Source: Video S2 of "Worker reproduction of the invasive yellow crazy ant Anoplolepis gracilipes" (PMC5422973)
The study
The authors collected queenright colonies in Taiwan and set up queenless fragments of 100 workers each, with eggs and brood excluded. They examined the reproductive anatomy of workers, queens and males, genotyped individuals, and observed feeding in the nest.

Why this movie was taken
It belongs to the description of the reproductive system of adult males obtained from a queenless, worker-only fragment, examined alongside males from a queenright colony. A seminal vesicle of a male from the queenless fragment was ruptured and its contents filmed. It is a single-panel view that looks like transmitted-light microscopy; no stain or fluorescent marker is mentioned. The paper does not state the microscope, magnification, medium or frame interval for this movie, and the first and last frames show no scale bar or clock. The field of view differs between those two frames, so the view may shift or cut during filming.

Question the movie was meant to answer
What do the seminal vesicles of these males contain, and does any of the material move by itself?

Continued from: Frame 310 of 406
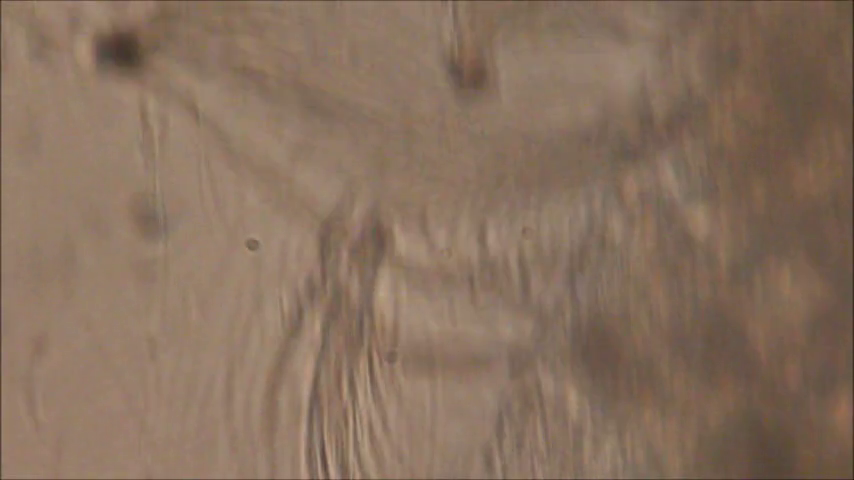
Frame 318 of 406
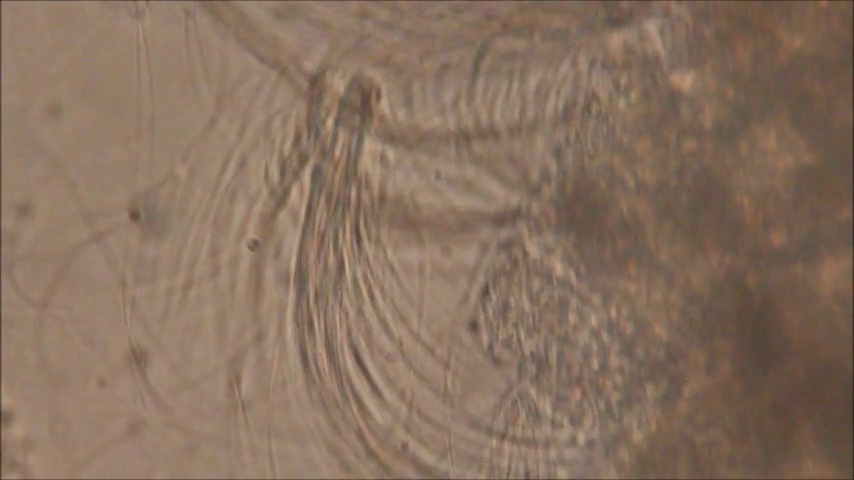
The sperm in the third bundle are clearly arranged as long tails running from two adjacent gathered ends. The stage movement slows to between a third and half of its earlier pace, carrying the first two convergence points out of view, and threads crossing the travel direction begin to reappear. This supports motion smear as the main cause of their loss.

The tails stay nearly parallel as they leave the dark ends, then spread in broad arcs that bend toward the torn tissue. So many threads sharing one origin makes a sperm bundle much likelier than debris. Other threads narrow toward a point at the tissue margin, perhaps another attachment or simply packed sheaves.

A rounded, granular mass also comes into view beside the tissue. It could be vesicle-wall cells, secretion, or densely packed sperm seen end-on; without a stain these cannot be distinguished. The loose filaments in the clear fluid have varied curves but mainly travel with everything else. Flagellar beating still cannot be separated from the displacement.

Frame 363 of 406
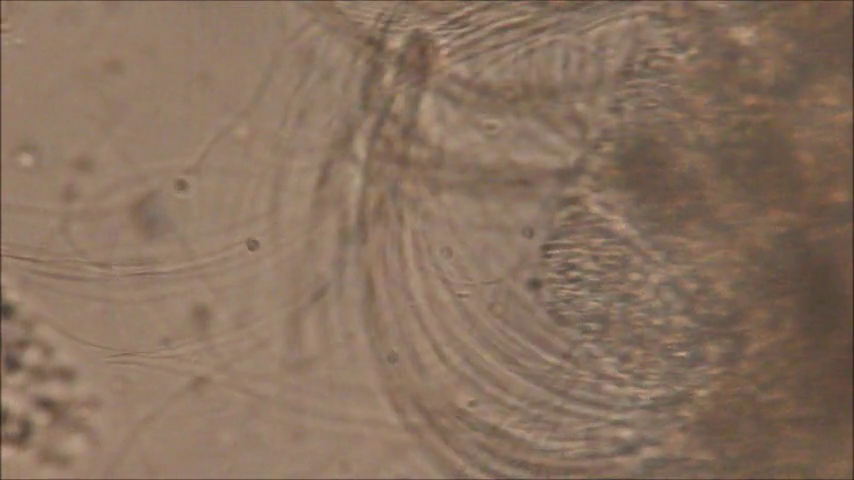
The sperm in this third bundle stay gathered at their two adjacent ends, and the flagella probably still bend. With the stage nearly at rest for much of the interval, the tails resolve as fine, wavy threads that sweep in one arc beneath the rounded granular mass. Over the steadiest stretch, the pattern of threads in the arc regroups while the ends hold their place. The granular mass keeps its grain over the same frames, so focus change is unlikely to be the cause. The change from one frame to the next is smaller than it was in the first two bundles, so these flagella may beat more weakly.

A smaller fan of threads also narrows to a point at the lower margin of the granular mass, so some sperm are probably still attached to, or packed against, torn vesicle tissue. The mass now shows a cobbled, close-packed texture, which suits wall cells or secretory granules as well as sperm seen end-on.

At the end, everything moves together toward the tissue side and smears, which is stage movement. It brings in a coarse granular clump across the clear fluid, probably another tissue fragment. No bundle disperses.

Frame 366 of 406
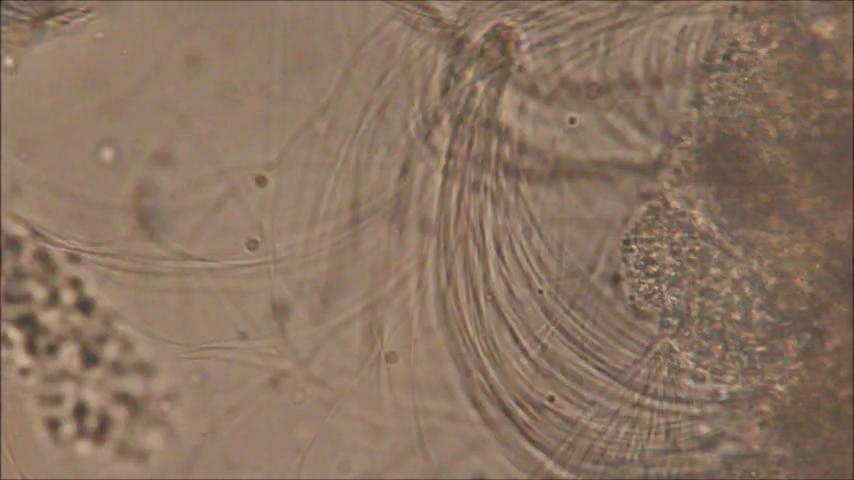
The sperm come through the displacement with their bundles intact. The two adjacent gathered ends, the granular mass and the clump across the fluid travel together, so this is stage movement, not swimming. The crossing tails vanish while the stage moves and all return within one frame as it slows, so motion smear hid most of them.

The sharper view shows how the sperm are arranged. The third bundle's tails sweep past the granular mass as a dense arc, while the smaller fan spreads from a sharp point at the mass's margin and crosses that arc at an angle. The fan is therefore probably a separate group of sperm gathered at the torn tissue. The mass itself is finely granular with a fairly distinct edge, whereas the clump contains coarser, dark rounded bodies, perhaps cells or secretory droplets. Many fine threads also lie loose between the bundle and the clump. Flagellar beating cannot be judged here.

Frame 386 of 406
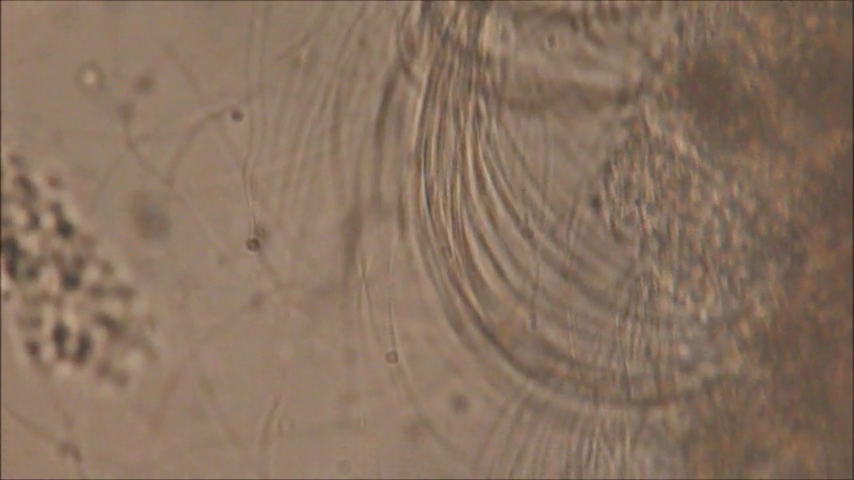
The sperm in the third bundle keep their tails gathered, and flagellar bending continues while the stage is nearly still. The stage first slips back a little, then rests for several frames near the middle of the interval. During that rest, the fine ripples across the dense arc and the pocket beside the tissue regroup around nearly fixed ends. The granular mass and the coarse clump keep essentially the same grain pattern, so they serve as quiet neighbours for comparison. That slightly favours wall cells or secretion over live sperm seen end-on in the mass, though tightly packed or immotile sperm could look just as still.

Then the bundle, mass and clump are carried together while two small specks hold still, so this is stage movement. Crossing threads fade and the grains streak along the travel direction, as smear predicts. The arc now shows its full sweep toward the tissue, and threads extend beyond its lower edge. They are probably the far ends of the smaller fan, supporting two sperm groups crossing at different depths. No bundle comes apart.

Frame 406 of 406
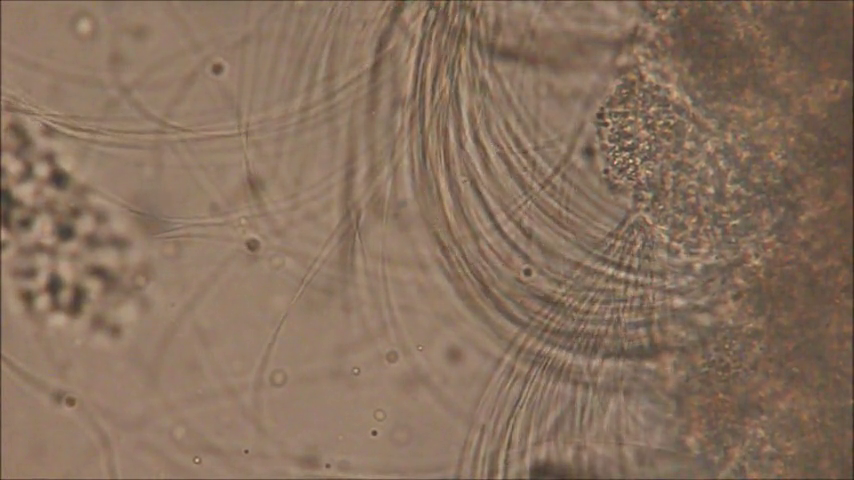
The sperm end the film still gathered in bundles, with flagella that still bend. The stage slows within the first few frames, so the crossing threads return from smear. The smaller fan can now be followed from its point at the margin of the granular mass, across the dense arc and out below it. This supports the last note's guess that two sperm groups cross there.

Long threads also span the clear fluid toward the coarse clump, and a small tuft narrows beside it. The dark spot at that tuft keeps its place through the stage movement, so it is probably dust rather than gathered heads.

Once the preparation is nearly still, strands in the arc and fan separate and regroup while the mass and clump keep their grain, so refocusing is a poor explanation. A loose filament that curves away from the arc into clear fluid also flexes from side to side, with the bend reaching points farther from the bundle slightly later. Overall, the vesicle contains abundant, threadlike, bundled cells, very probably sperm, and their flagella move by themselves. The movie shows no bundle swimming away or dispersing.

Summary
A male ant's seminal vesicle stores sperm until mating. This ruptured vesicle releases abundant long, threadlike cells, very probably sperm. They lie in overlapping sheaves whose threads converge on compact ends, probably clustered heads held by cyst remnants or secretion (frame 1). The first two gathered ends keep nearly the same spacing through frame 310, despite several stage movements and a focus shift near frames 190–210. The third bundle is already present below the first fan in frame 1 and shows two adjacent ends by frame 310.

The flagella beat. From about frame 46 to 296, while the stage is mostly still, a loose filament beside the first bundle bends rhythmically. The bends begin small near the bundle, grow outward and reach the free end a few frames later, repeating roughly every 7 to 11 frames in its steadiest stretch. Over the same frames the threads in the bundles rearrange strongly while their gathered ends and the torn tissue hardly change. The later field (frames 318–406) shows the third bundle's arc crossing a smaller fan that meets a granular mass beside the torn tissue; its threads still move, apparently more weakly. No bundle swims away or disperses. Without a stated frame interval, the beat cannot be given per second, nor any speed.

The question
Largely answered. The contents are clear in form: abundant slender threads in bundles, with some looser threads and granular material (frames 1, 92, 300 and 406). Their shape and source make them very probably sperm, although no nuclear stain confirms heads.

Some of this material does move by itself. The best evidence is the loose filament's outward-travelling bends (frames 46–296), since drift, focus change or a shaken base would not make a wave that grows along its length. Bundled threads very probably beat too, because they keep rearranging while neighbouring tissue keeps its grain. Movement is uneven, and several loose filaments stay almost still. The large displacements, as around frames 32 and 310, are stage movement, and the tails that vanish then are smeared, not lost. The movie shows neither progressive swimming nor fertilizing ability, and includes no comparison with a male from a queenright colony.

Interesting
1. The sperm remain bundled after release. Mature males of another formicine ant, *Lasius pallitarsis*, also carry bundles in their seminal vesicles, with heads set in a fibrous cap and tails that undulate (PMC3966874), so bundling need not mean that this male is immature. Whether the bundles are an adaptation or cyst material that failed to break down is open in both ants. DNA staining and electron microscopy would show whether heads share a matrix. Comparing male ages, and female tracts just after mating, would show when bundles separate.

2. Activity is uneven: one loose filament beats steadily while some near it barely move. The still ones may be damaged, stuck, or beating out of focus; some show two strands and may be small groups. I am confident of the difference but not of its cause. High-speed imaging with viability staining, and immobilized controls, would test this. Adding seminal fluid would show whether quiet cells can be activated; in a leaf-cutting ant, seminal fluid raises the proportion of motile sperm (PMC5865361).

3. A smaller fan converges at the margin of the granular mass (frames 363–406). Sperm may be anchored to vesicle lining or secretion, or merely pressed there by rupture. The contact is visible, but attachment is uncertain. Sections of intact vesicles, with nuclear and membrane stains, would identify the mass and show whether sperm heads contact it. The same stains could identify the coarse clump nearby.

